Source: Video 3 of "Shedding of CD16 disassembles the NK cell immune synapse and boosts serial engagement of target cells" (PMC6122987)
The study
The authors use human primary natural killer (NK) cells, activated through the Fc receptor CD16 or the receptor NKG2D, and ask how NK cells interact with several target cells in turn. They test what shedding of CD16 from the NK cell surface does, using the ADAM17 inhibitor TAPI-0 or a non-cleavable CD16.

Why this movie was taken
It appears to be the condition without inhibitor, paired with a TAPI-0 movie (Video 4). IL-2-cultured NK cells were mixed with Daudi cells (a malignant human B cell line) opsonized with the anti-CD20 antibody rituximab, at 1 NK cell to 3 targets, and placed in a small microwell (50 × 50 µm). Single panel, fluorescence over brightfield: NK cells blue, Daudi-rituximab green, dead cells red (dead-cell dye ToPro-3); yellow marks cells beginning to die. Confocal, one image every 3 min for about 8 h; the printed clock is h:min. The scale bar is 20 µm in the matching figure; its length is not stated for the movie.

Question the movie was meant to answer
How does the NK cell interact with the target cells over time, how long does each contact last, and what becomes of each cell?

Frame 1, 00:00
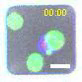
One primary NK cell shares a microwell with three Daudi B cells coated in rituximab. The antibody binds CD20 on each target and presents its Fc tail to CD16 on the NK cell. From other work, CD16 engagement triggers adhesion, an organised immune synapse, and polarised release of perforin and granzymes, which kill the target. Activation also switches on ADAM17, which cleaves CD16 from the NK surface. With no inhibitor here, as it appears, shedding should be free to occur, and the movie can test whether the NK cell lets go of one target, moves to the next, and still kills.

The NK cell is already engaged: it lies flattened along one side of a Daudi cell, with NK and target labels overlapping at a broad interface. This contact began before recording, so its measured duration will be a minimum. A small knob carrying target label sits at the contact edge, possibly a membrane bleb or a piece of target being pulled off. The engaged target is still round and keeps its label, without ToPro-3 entry, so no death is evident yet. The other two targets look intact, one close to the NK cell and one far off. A faint ToPro-3-like patch over the NK cell is ambiguous; one frame cannot show that its membrane is compromised.

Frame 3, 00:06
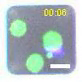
The NK cell is crawling around its target without letting go. Over six minutes it moves about a quarter of the way around the Daudi cell, and the broad overlap of NK and target labels moves with it. Adhesion is therefore holding while the contact site shifts, probably because actin-driven movement makes new CD16–rituximab and integrin bonds as older ones release. Whether CD16 shedding helps that release cannot be seen here.

The small target-labelled body travels with the NK cell and was clear of the target's outline at 00:03, so an attached bleb, one earlier suggestion, now looks less likely. It may be a torn-off target fragment or debris from an earlier encounter.

The ToPro-3-like patch also stays with the NK cell, near the contact. Active crawling argues against a dead NK cell, but the patch's source remains unknown. All three targets remain rounded and keep their label, so no killing is evident after at least six minutes of contact.

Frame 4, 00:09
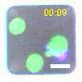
The NK cell is spreading over its target and tightening the conjugate instead of letting go. The zone where NK and target labels overlap now reaches further around the Daudi cell, and NK label appears on both flanks of the contact. Actin-driven spreading, fed by CD16–rituximab signals and integrin adhesion, would probably widen the contact this way, though the NK cell may also be sliding partly over or under the target. The pair shifts together by roughly 5 µm while the nearby free target stays put, so the bond is strong enough to carry the target along.

The small target-labelled body now merges with the contact edge, so I was too quick to discount an attached bleb; a fragment pressed against the target would look the same. The ToPro-3-like patch stays with the NK cell, still unexplained. The engaged target's main body keeps its label without clear dye entry, so contact has lasted at least nine minutes with no death evident.

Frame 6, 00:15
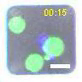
The NK cell has swung its body to a new flank of the same Daudi cell without letting go. It stays spread beneath the target until 00:12, then within three minutes shifts roughly 15 µm, with a fresh overlap zone along the new flank. Such speed implies rapid actomyosin-driven crawling and quick turnover of adhesions, so the spreading I read as a tightening conjugate now looks more like a step in this movement.

A small NK-labelled patch remains at the old site, against the target-labelled body. It is probably the cell's trailing uropod, still joined out of plane, though shed NK membrane is possible. That body stood clear of the target at 00:12, which again favours a fragment over a bleb.

The ToPro-3-like patch is not visible in this frame, though the NK cell may have moved it out of focus; a cell migrating this vigorously is alive whatever the patch is. The target remains round and dye-free after at least 15 minutes of contact.

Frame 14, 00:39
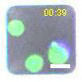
The NK cell makes two more large moves around the same Daudi cell before it pauses. Between 00:21 and 00:24 it passes from one flank to nearly the opposite one, then between 00:27 and 00:33 it swings back by about a quarter turn. Only from 00:33 to 00:39 does it hold roughly one side, as a crescent of NK label. So brief a pause is weak evidence for a stable synapse with polarised lytic granules, and neither actin nor granules are labelled. The pair shifts by about half a cell diameter, still bonded, so adhesion is being remade at each move without complete release.

The target-labelled body trails behind, catching up around the target until it sits beside the NK cell. Because their spacing changes, simple rotation of the pair does not explain this; a fragment tethered to the NK cell's rear is likelier, although a bleb remains possible.

The ToPro-3-like patch reappears at 00:18; its coming and going in a crawling cell argues against NK death. The target shows no clear dye entry after at least 39 minutes of contact.

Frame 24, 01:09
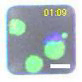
The NK cell still cannot settle, and the pause seen at 00:39 does not last. By 00:45 it has crossed to the target's other flank, and by 00:54 it is back again. It then rounds up on a narrower contact at 01:00–01:03, as if partly disengaging, but by 01:09 it has spread again, flattening the target's surface beneath it. Adhesion is probably being released and rebuilt repeatedly, with CD16–rituximab and integrin bonds remaking the contact. CD16 shedding could contribute to the release, but it is not measured here.

The target-labelled body rides on the NK cell's far side at 01:03, with NK label between it and the target, and trails at one end at 01:09. That strongly favours a fragment carried by the NK cell over a target bleb.

After at least 69 minutes of contact the target keeps its label without clear ToPro-3 entry. The distant, untouched target shows a faint warm-toned patch and a less regular outline at 01:09; one frame cannot establish that it is dying.

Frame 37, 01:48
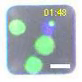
The NK cell is withdrawing from its broad contact but has not let go. The wide overlap of NK and target labels persists until 01:18; from 01:21 the NK cell is compact and joined to the target mainly by a narrow attachment, stretching out from it at 01:42. The target's flattened side rounds up again, as expected once the NK cell stops spreading over it. The pair still shifts and turns together, so this small attachment bears load. Loss of CD16–rituximab and integrin bonds at the edges probably narrows it; CD16 shedding could contribute, but falling activation signals or actin retraction could do the same.

The target-labelled fragment stays on the NK cell, mostly away from the target, supporting its being carried cargo. After at least 108 minutes of contact, the target remains round, labelled and without clear ToPro-3 entry, so the retreat precedes any visible death. The distant target has regained a smooth outline, so the irregularity at 01:09 was not the start of death.

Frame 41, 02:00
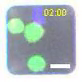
The NK cell is hauling its target through the well, so the withdrawal I described at 01:48 has not led to release. The target moves nearly one cell diameter in two bursts, by 01:51 and between 01:57 and 02:00, with little movement between them. The NK cell stays attached throughout, with a wider strip of label overlap from 01:54, and by 02:00 it stretches away toward the well wall. That posture suggests actomyosin-driven crawling with the target in tow, held by the remaining CD16–rituximab and integrin bonds.

The tow brings the target up against the previously distant Daudi cell. The NK cell itself does not clearly touch this second target, so serial engagement has not begun.

The target-labelled fragment blends into the NK signal at 01:51 and is not distinct afterward; it may be out of focus, hidden at the contact, or internalised. After at least 120 minutes of contact, the target still shows no clear ToPro-3 entry.

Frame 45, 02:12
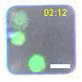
The NK cell has begun serial engagement, adding a second Daudi cell before it has let go of the first. By 02:03 the NK cell squeezes in beside the second Daudi cell while still touching the first, which can be followed by its larger size. Both targets are carried along as the NK cell moves down the well wall, and by 02:12 a bright overlap of NK and target labels marks firm contact with the second.

The first target stays round and bright until 02:09, then loses most of its label within three minutes, leaving a grainy ghost. Cytoplasmic dye leaking through a ruptured membrane could do this, but no ToPro-3 signal replaces the label, as it should once nucleic acid is exposed. The NK cell has just been pushing its targets about, so this one has more likely been moved out of the confocal plane, and its death is not shown. Its contact lasted at least 123 minutes before the second target was touched. Complete release from the first target is not yet clear, and CD16 shedding remains unmeasured.

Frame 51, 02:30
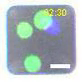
The NK cell lets go of the second Daudi cell and re-engages the first, which is still alive as far as the label shows. That first target regains bright, even label by 02:15 and, despite dimming briefly again at 02:24, is bright at 02:30. A ruptured cell could not refill with dye, so the fading at 02:12 was drift out of focus.

From 02:18 the compact NK cell bridges the two targets. It then elongates out between them at 02:27, and by 02:30 has a broad overlap with the first target and a clear gap from the second. Actomyosin pulling probably broke the second bond while CD16–rituximab and integrin bonds rebuilt the first; CD16 shedding could aid the release but is unmeasured. The second contact lasted about 24–27 minutes, perhaps interrupted at 02:15.

The second target's slightly warm tint is no stronger at 02:30 than before any NK contact, so it does not indicate dye entry. The ToPro-3-like patch fades as the NK cell stretches and moves, further evidence that it is alive.

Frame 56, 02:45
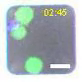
The NK cell returns to the second Daudi cell with the first in tow, so its release at 02:30 was a pause in serial contact rather than a final exit. By 02:33 it has reached the opposite wall, pulling the first target about 10 µm toward it. By 02:36 it has moved to the target's other side, a rapid switch that implies its leading edge re-forms by actin remodelling while some adhesion holds. It then drags the target back, touching the second target by 02:39 and overlapping it broadly by 02:42.

At 02:45 the NK cell sits against the wall, mainly on the second target. The first has been brought back over 20 µm, nearly half the well's width, and tapers toward the cluster as if pulled, though whether the NK cell still grips it directly is unclear. Retained CD16–rituximab and integrin bonds could explain the towing, so any CD16 shedding has not produced clean detachment.

Both targets keep their label without clear ToPro-3 entry after repeated contact; the third remains untouched.

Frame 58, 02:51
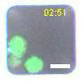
The NK cell is carrying both Daudi cells along the well wall toward the third. NK cell and targets travel together by over 20 µm in six minutes, roughly half in each three-minute step. At 02:48 the NK cell sits wedged at the junction of the two targets, so it probably holds both through CD16–rituximab and integrin bonds while crawling along the wall. This answers the doubt at 02:45 about whether the first target was still gripped, though target-to-target adhesion could help.

By 02:51 the NK label has shrunk to a small overlap patch at the wall, suggesting that the NK cell is mostly hidden by the first target or out of focus. That target is elongated, probably squeezed or pulled during transport.

The second target dims within three minutes to a grainy ghost. Membrane rupture could do this, but the first target looked the same at 02:12 and recovered, so focal drift is at least as likely. Clear ToPro-3 entry is still missing, and the third target remains bright and untouched.

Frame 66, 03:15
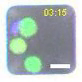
The NK cell keeps working between its first two targets, and the second Daudi cell now appears to be starting to die. By 03:15 a yellowish tint has spread through that cell, identified by its smaller size, while its outline stays round and its target label bright. In this movie's scheme yellow marks early death: some ToPro-3 is probably entering through a membrane made leaky by perforin and granzymes, without full rupture. The tint was absent when this cell was last sharply seen at 02:48, so onset falls 45–72 minutes after first contact.

The first two targets fade and recover repeatedly, so the dimming at 02:51 was not rupture. The third stays bright throughout, which suggests that the NK cell is moving its targets in depth. The two trade places along the wall by 03:00 and have traded back by 03:06.

At 03:15 the NK cell overlaps broadly with the first target, still without clear dye entry after 195 minutes of recurrent contact, and barely, if at all, touches the second. The third remains untouched by the NK cell.

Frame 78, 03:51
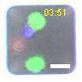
The second Daudi cell has now died, the first clear kill in this movie. Its tint deepens until about 03:39, and it stays round and full of target label through 03:48; by 03:51 it has lost that label and left a smaller ToPro-3-positive remnant. Dye entry makes this membrane rupture rather than another focal fade: cytoplasmic label leaks out while ToPro-3 binds exposed nucleic acid. Rupture comes about 105 minutes after first contact and at least half an hour after the clear tint, so damage builds slowly before an abrupt collapse within one three-minute step. Perforin and granzymes are the likely cause.

The NK cell is mainly engaged with the first target throughout, so it need not grip a victim broadly until rupture. It stays close enough to the second for slight contact, sliding between the two by 03:48 with its edge still against the dying cell. By 03:51 it has separated from the corpse, with the first target still attached. Whether death or CD16 shedding aids this separation is unknown.

The first target keeps its label after at least 231 minutes of recurrent contact; the third becomes slightly oval but remains untouched.

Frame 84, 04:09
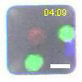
The NK cell is finally parting from its first victim while keeping hold of its older target. The ToPro-3-positive corpse drifts about 15 µm from the wall into mid-well, mostly by 04:03, in the direction the NK cell is travelling. It was probably towed by a thin tether or residual CD16–rituximab bonds, so the separation I described at 03:51 was not complete; passive drift is possible. By 04:09 the corpse has stopped and the NK cell has moved well clear. Its dye signal is broader and fainter, fitting a swelling, disintegrating cell or one out of focus.

From 04:00 the NK cell swings around the first target and hauls it to the opposite wall, covering about 15 µm in the last three minutes. Killing has thus not exhausted its motility. This target's brief dimming at 03:57 reverses, and it shows no clear dye entry after at least 249 minutes of recurrent contact.

The untouched third target becomes angular, then rounds up by 04:00, consistent with its own cortical activity rather than attack.

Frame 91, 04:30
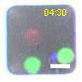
The NK cell tows its first target along the wall, then slows and shifts its grip. The pair covers about 16 µm by 04:15, with the NK cell leading, so the adhesion still bears load. The target then stays near the well corner while the NK cell works around it, its broad label overlap at 04:15 shrinking to a narrow edge contact by 04:30. Retraction of the NK cell edge and loss of CD16–rituximab and integrin bonds could both narrow the contact, with CD16 shedding a possible, unmeasured contributor. Earlier narrowings reversed, so this is not yet detachment.

The corpse keeps its diffuse ToPro-3 signal and does not follow the NK cell, which supports true separation from that victim. The first target shows only fleeting warm specks near the contact and remains round and labelled after at least 270 minutes of recurrent contact, so lethal damage is not evident. The NK cell now faces the third target across a clear gap; that cell's brief broadening at 04:27 occurs without contact and reverses.

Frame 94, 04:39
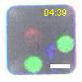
The NK cell is letting go of its first target, the most complete separation from it so far. A thin band of label overlap still joins them at 04:30–04:33. From 04:36 a narrow gap opens, and by 04:39 it runs along most of the flank, with only the NK cell's upper end still close to the target. Loss of the last CD16–rituximab and integrin bonds as the NK edge retracts would do this; CD16 shedding could help but is not measured.

The target then moves about 8 µm along the wall in three minutes, farther than the NK cell does. A thin out-of-plane tether or recoil may account for this, so release is not yet certain. The target leaves round and fully labelled after at least 273 minutes of recurrent contact, so prolonged contact has not meant death.

The NK cell elongates and its label dims, probably because it flattens or leaves focus. A small ToPro-3-like speck on it remains unexplained. Its gap to the untouched third target narrows, without contact.

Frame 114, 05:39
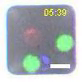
The NK cell has now fully released its first target, which still shows no sign of death, and is slowly closing on the third Daudi cell. Release is not one clean step: at 04:48 the NK cell's tip still reaches toward the target, and at 05:00 the NK cell is pinched and stretched beside it, perhaps still tethered. From 05:06 a clear gap opens and persists, and the target no longer follows, so the last CD16–rituximab and integrin bonds have probably gone. CD16 shedding could contribute but remains unmeasured. The target stays round and labelled after about five hours of recurrent contact, though a lethal hit could still act later.

The NK cell shifts only about 10 µm in this hour, far slower than its earlier bursts, suggesting reduced motility, though it keeps changing shape. By 05:39 it lies beside the third target, with at most a narrow edge contact and no broad overlap.

A faint ToPro-3-like speck stays near the first target as the NK cell leaves, so it is probably debris rather than NK nuclear staining. The corpse stays put.

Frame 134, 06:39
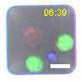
The NK cell probes beside the third Daudi cell, then backs off without forming a lasting synapse. From 05:48 to 06:18 it stays close enough for slight edge contact while it elongates, turns and shortens, but NK and target labels never overlap broadly. By 06:30 it has rounded up with a clear gap, and by 06:39 the gap is wider, so the approach I described at 05:39 did not become stable engagement. Its net displacement is less than half a Daudi diameter, and it no longer tows a target.

Weak CD16–rituximab signalling could explain this failure to spread, and CD16 shedding after hours of contact could cause it. Reduced rituximab on the target, general fatigue or desensitised signalling would look the same. The rounded NK cell keeps its label without clear ToPro-3 entry, so it is more likely quiet than dead.

Both remaining targets stay round and labelled, leaving one kill so far. The corpse stays put with its diffuse, patchy dye signal, as expected of a disintegrating cell.

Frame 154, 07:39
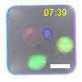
The first target, identified by its place at the wall, now appears to be dying without the NK cell on it. From about 06:48 a yellowish tint rises in this Daudi cell, is plain by 07:00, levels off near 07:15 and persists to 07:39, while its outline stays mostly round and its target label bright, as in the second target before rupture. The labelled outline also shrinks by roughly a tenth in diameter, which fits apoptotic contraction or label loss at the rim. The tint begins about 100 minutes after clear release, so the lethal hit probably came during the hours of contact, and granzyme-triggered apoptosis or slow membrane failure played out afterward. Antibody-driven death without NK help, or poor health after hours in culture, cannot be excluded.

The NK cell briefly abuts the third target around 07:00 but leaves without spreading. It then crawls roughly 13 µm between 07:18 and 07:30, so it was quiet, not dead, and general exhaustion explains its failed engagement less well. CD16 loss remains possible but unmeasured. The third target changes shape and shifts slightly, still free of clear dye entry.

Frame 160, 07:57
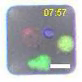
The third Daudi cell is now actively changing shape without any help from the NK cell. It is oval until 07:45, then from 07:48 pushes out a broad lobe at one end and tapers at the other, becoming markedly asymmetric by 07:57. Its label stays bright without clear ToPro-3 entry, so cortical actomyosin polarising a living cell, as in slow crawling, is likelier than attack. Early apoptotic deformation or an unseen NK hit cannot be excluded.

The first target keeps its yellowish tint, now fairly even, but remains round and full of target label. About 70 minutes after the tint began it has not ruptured, whereas the second target ruptured within 36 minutes of its first visible tint and at most an hour after onset. A weaker lethal hit could explain the slower course. Its death is therefore still incomplete.

The NK cell rounds and elongates almost in place, alive but touching no target. As the recording nears eight hours, there is one confirmed kill, one cell apparently dying and one without dye entry; CD16's part in these releases remains unmeasured.

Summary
An NK cell uses CD16 to bind rituximab on Daudi cells, forms an adhesive contact, and can kill through perforin and granzymes. Here, one NK cell is already attached to its first target at 00:00. It circles that target, repeatedly widening and narrowing the contact, and tows it from about 01:51. It touches a second target at 02:03, releases it by 02:30, and returns by 02:39–02:42 with the first in tow. The second target, free of tint when last sharp at 02:48, is yellowish by 03:15 and ruptures between 03:48 and 03:51 into a ToPro-3-positive remnant, the only confirmed death. The corpse separates by 04:09. The first target is released stepwise between 04:36 and about 05:06, and gains an early-death tint from about 06:48 without rupturing by 07:57. The third target receives only brief possible edge contacts and becomes asymmetric at the end without dye entry. The NK cell slows but remains motile. Target identities rest on size, position and continuity, because cells often left focus. Distances take the well as 50 µm; if the bar is 20 µm they are about 1.4 times larger.

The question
The movie answers this partly. The NK cell contacted its targets serially but with overlap, holding the first while engaging the second. The first contact lasted at least 273 minutes, possibly about five hours, and began before recording. The second lasted about 24–27 minutes, then recurred intermittently from 02:39 until its rupture, with edge contact still visible at 03:48. The third never showed broad contact. Outcomes were one dead target (03:15–03:51), one apparently dying (from 06:48), one without dye entry, and a living NK cell. Release is clearest at 02:30 and from 05:06. In the paired TAPI-0 movie, the NK cell instead stays beside its two victims from 01:51 to about 06:00, then draws out on a long tether. Related work found that TAPI-0 reduced NK detachment and serial killing (PMC8008054). Neither movie measures CD16 shedding, and one well each cannot show that shedding caused release.

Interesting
1. Contact time did not predict death order: the second target died first, and the first became tinted about 100 minutes after release. Lytic hits may vary in strength or act slowly. The order is fairly certain, the cause is not. Imaging granule release (CD107a), target calcium and a granzyme or caspase reporter would time each hit; wells without NK cells would test spontaneous death.

2. The NK cell hauled live targets across much of the well. Strong residual adhesion could delay release yet bring new targets within reach, as at 02:00–02:03. I am confident of the towing, less so of its benefit. LFA-1 blockade, non-cleavable CD16 and actin imaging could separate the forces involved.

3. A small target-labelled body travelled with the NK cell until about 01:51. It could be membrane taken by trogocytosis, which might remove CD20–rituximab from targets, but its origin preceded recording and debris is possible. Labelled rituximab, CD20 and target membrane, imaged from first contact, would test this.

